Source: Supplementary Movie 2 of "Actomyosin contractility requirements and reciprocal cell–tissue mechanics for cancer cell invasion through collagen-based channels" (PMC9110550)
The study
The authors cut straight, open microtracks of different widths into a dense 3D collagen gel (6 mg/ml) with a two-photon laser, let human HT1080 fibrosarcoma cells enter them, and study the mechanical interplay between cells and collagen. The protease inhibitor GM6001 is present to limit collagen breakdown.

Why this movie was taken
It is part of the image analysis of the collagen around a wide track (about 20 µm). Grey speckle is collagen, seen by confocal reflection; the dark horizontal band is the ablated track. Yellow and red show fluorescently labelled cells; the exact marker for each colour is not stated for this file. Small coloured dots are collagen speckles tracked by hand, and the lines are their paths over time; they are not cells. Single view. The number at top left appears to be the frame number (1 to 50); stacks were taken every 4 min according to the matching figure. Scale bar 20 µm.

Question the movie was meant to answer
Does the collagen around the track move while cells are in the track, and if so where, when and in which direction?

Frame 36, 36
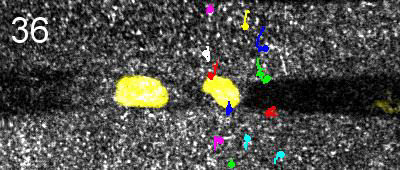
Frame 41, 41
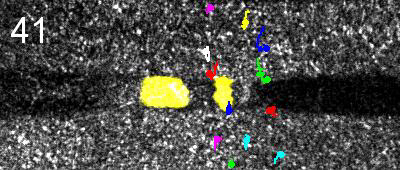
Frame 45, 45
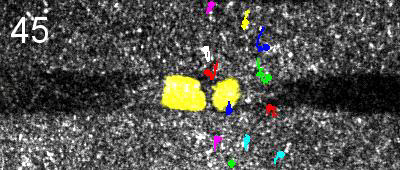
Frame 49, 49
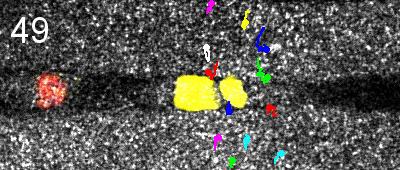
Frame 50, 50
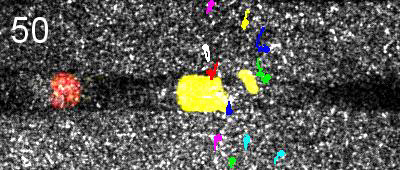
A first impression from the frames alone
A cell that stalls in the track appears to go through mitosis there, ending in a probable anaphase split. Frames show: the follower stops, its label becomes kidney-shaped (36-38), compacts to a bar across the track (40-43), broadens (44-45), becomes an oblique band (47-48), fills out (49), and at 50 is replaced by a thin band of about half the area displaced several µm forward. At the same step the third cell's label gains a pointed front on the opposite side, with brighter streaks. Established: condensed chromosomes can form an indented or ring-like prometaphase mass, then a plate, which splits perpendicular to its plane. Inference: this sequence explains the arrest, compaction, rocking and halving together, with roughly 50 min from indentation to split. The background does not mention division. The marker is not stated and the second half overlaps the third cell.

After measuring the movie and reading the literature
Cancer cell probably divides inside collagen track
One cancer cell that stopped in a collagen tunnel was very probably dividing: its labelled DNA formed a bar across the tunnel, tilted, and in the last frame about half of it jumped forward, although the other half cannot be seen separately.

First, what could not be tested: the z-stack, unclipped intensities and frames after 50 are not available, so two daughter nuclei were never seen. The claim rests on one cell in one recording.

The second cell in this wide collagen track stops at the tracked wall speckles and its chromatin changes in an ordered way. Up to frame 33 the nucleus is an oval of about 790-880 px moving right. From frame 34 it hardly moves. At 36-38 it is broad and indented; by 43 it is a bar of 15 by 7.6 um across the track. It broadens at 44-46, tilts at 47-49, and at 50 is replaced by a band with just under half the area, displaced about 7 um.

Two facts favour mitosis. Fig. 3 labels the yellow signal H2B/eGFP, so it is chromatin. The displaced band keeps its tilt and moves along its own normal, as a chromatid set should. A third is weaker: in the same step the neighbouring third nucleus gains a front outgrowth of 217 px after opening, against 0-13 px in frames 40-49, but 3 um from the mirror-image place, and that nucleus was already gaining label. Also against: the bar re-expands at 44-46, brightness hardly rises (clipped), and total label falls 7% at 50, as a focus change could cause. I put mitosis at 0.87 and anaphase at frame 50 at 0.72; the rear sister is an inference.

There is no independent repeat: Movie 1 is the same recording, and Movies 3 and 4 gave none certain and one ambiguous candidate in a scan without a positive control.

The paper does not mention division in tracks. Its image panel stops at 140 min, just as indentation begins, while its force curves continue to about 200 min, with late maxima of about 36 and 40 nN read by eye. So, in this recording, the late force points were read beside a stopped, probably dividing cell. I do not claim that mitosis causes that force: the wall dots moved slightly apart (30.5 px at frame 30, 38.2 at 50), and the third cell, lasting collagen deformation or hand tracking could set the values.

HT1080 division in collagen and 12 um channels is known (PMC4872764), as is collagen deformation by mitotic cells (PMC7887597). What is left is one probable case in a laser-cut collagen track and a caveat on one force curve.

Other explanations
1. Interphase nucleus squeezed by the approaching third nucleus, then pushed out of plane. For: the nuclei close up; re-expansion at 44-46. Against: indentation and compaction start with a visible gap between them; the band keeps its tilt when it halves. 0.09.
2. Plane or stabilisation change at frame 50 makes one plate look halved. For: total label falls 7%, Movie 1's brightness looks altered at 50, and the fragment lies at the upper wall. Against: the third cell's rear moves only 1-2 px and collagen intensity does not jump. 0.18, for the final split only.
3. Apoptotic condensation. For: compaction. Against: one ordered band, no scattered fragments. 0.04.
4. The outgrowth is the third nucleus's own bulge. For: bulging and label gain already at 46-48, bright collagen over it, 3 um off the predicted place. Against: opened residual 217 px against 0-13 before. 0.35, for the rear-half assignment only.

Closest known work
Nearest: PMC4872764 (opened in passages): HT1080 with H2B-mCherry dividing in collagen and in 12 um collagen-coated microchannels, with reflection imaging of collagen. Same: cell line, chromatin label, confinement, collagen. Differs: not in laser-cut collagen tracks, and no queue of migrating cells.
PMC7887597 (opened in passages): MDA-MB-231 and MCF10A divide in collagen and push along the mitotic axis with inward matrix movement across it, also under MMP inhibition. Differs: embedded cells, no pre-cut track.
PMC12998415 (opened): track protocol; the word search found no mitosis.
PMC9110550: source paper, opened.
Left as new: one probable division in a pre-cut deformable collagen track, and its coincidence with the late part of the paper's force curve.

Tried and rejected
- That mitosis pulls the wall further in: not supported. The hand-placed wall dots were 51 px apart in y at frame 1, 25.5 at 21, 30.5 at 30, 35.6 at 36 and 38.2 at 50: the wall relaxed slightly before and during the event. The blue dot is at an identical place in most frames 36-46, so manual tracking may simply have stopped changing. The rise of curve a in Fig. 3H therefore does not come from the inner dot moving inward.
- Collagen reappearing ahead at 44-50 (dark width 38 px at frame 43, 0 at 50, x=270) as a mitotic effect: similar filling accompanied the leader, and the region behind also brightens at 48-50.
- Bright nuclei in Movie 3 (frames 84, 204) as mitoses: overlapping nuclei that separate, and one nucleus that never splits.
- First residual test: spoiled by fusion of the nuclei at frame 49; replaced by a check.

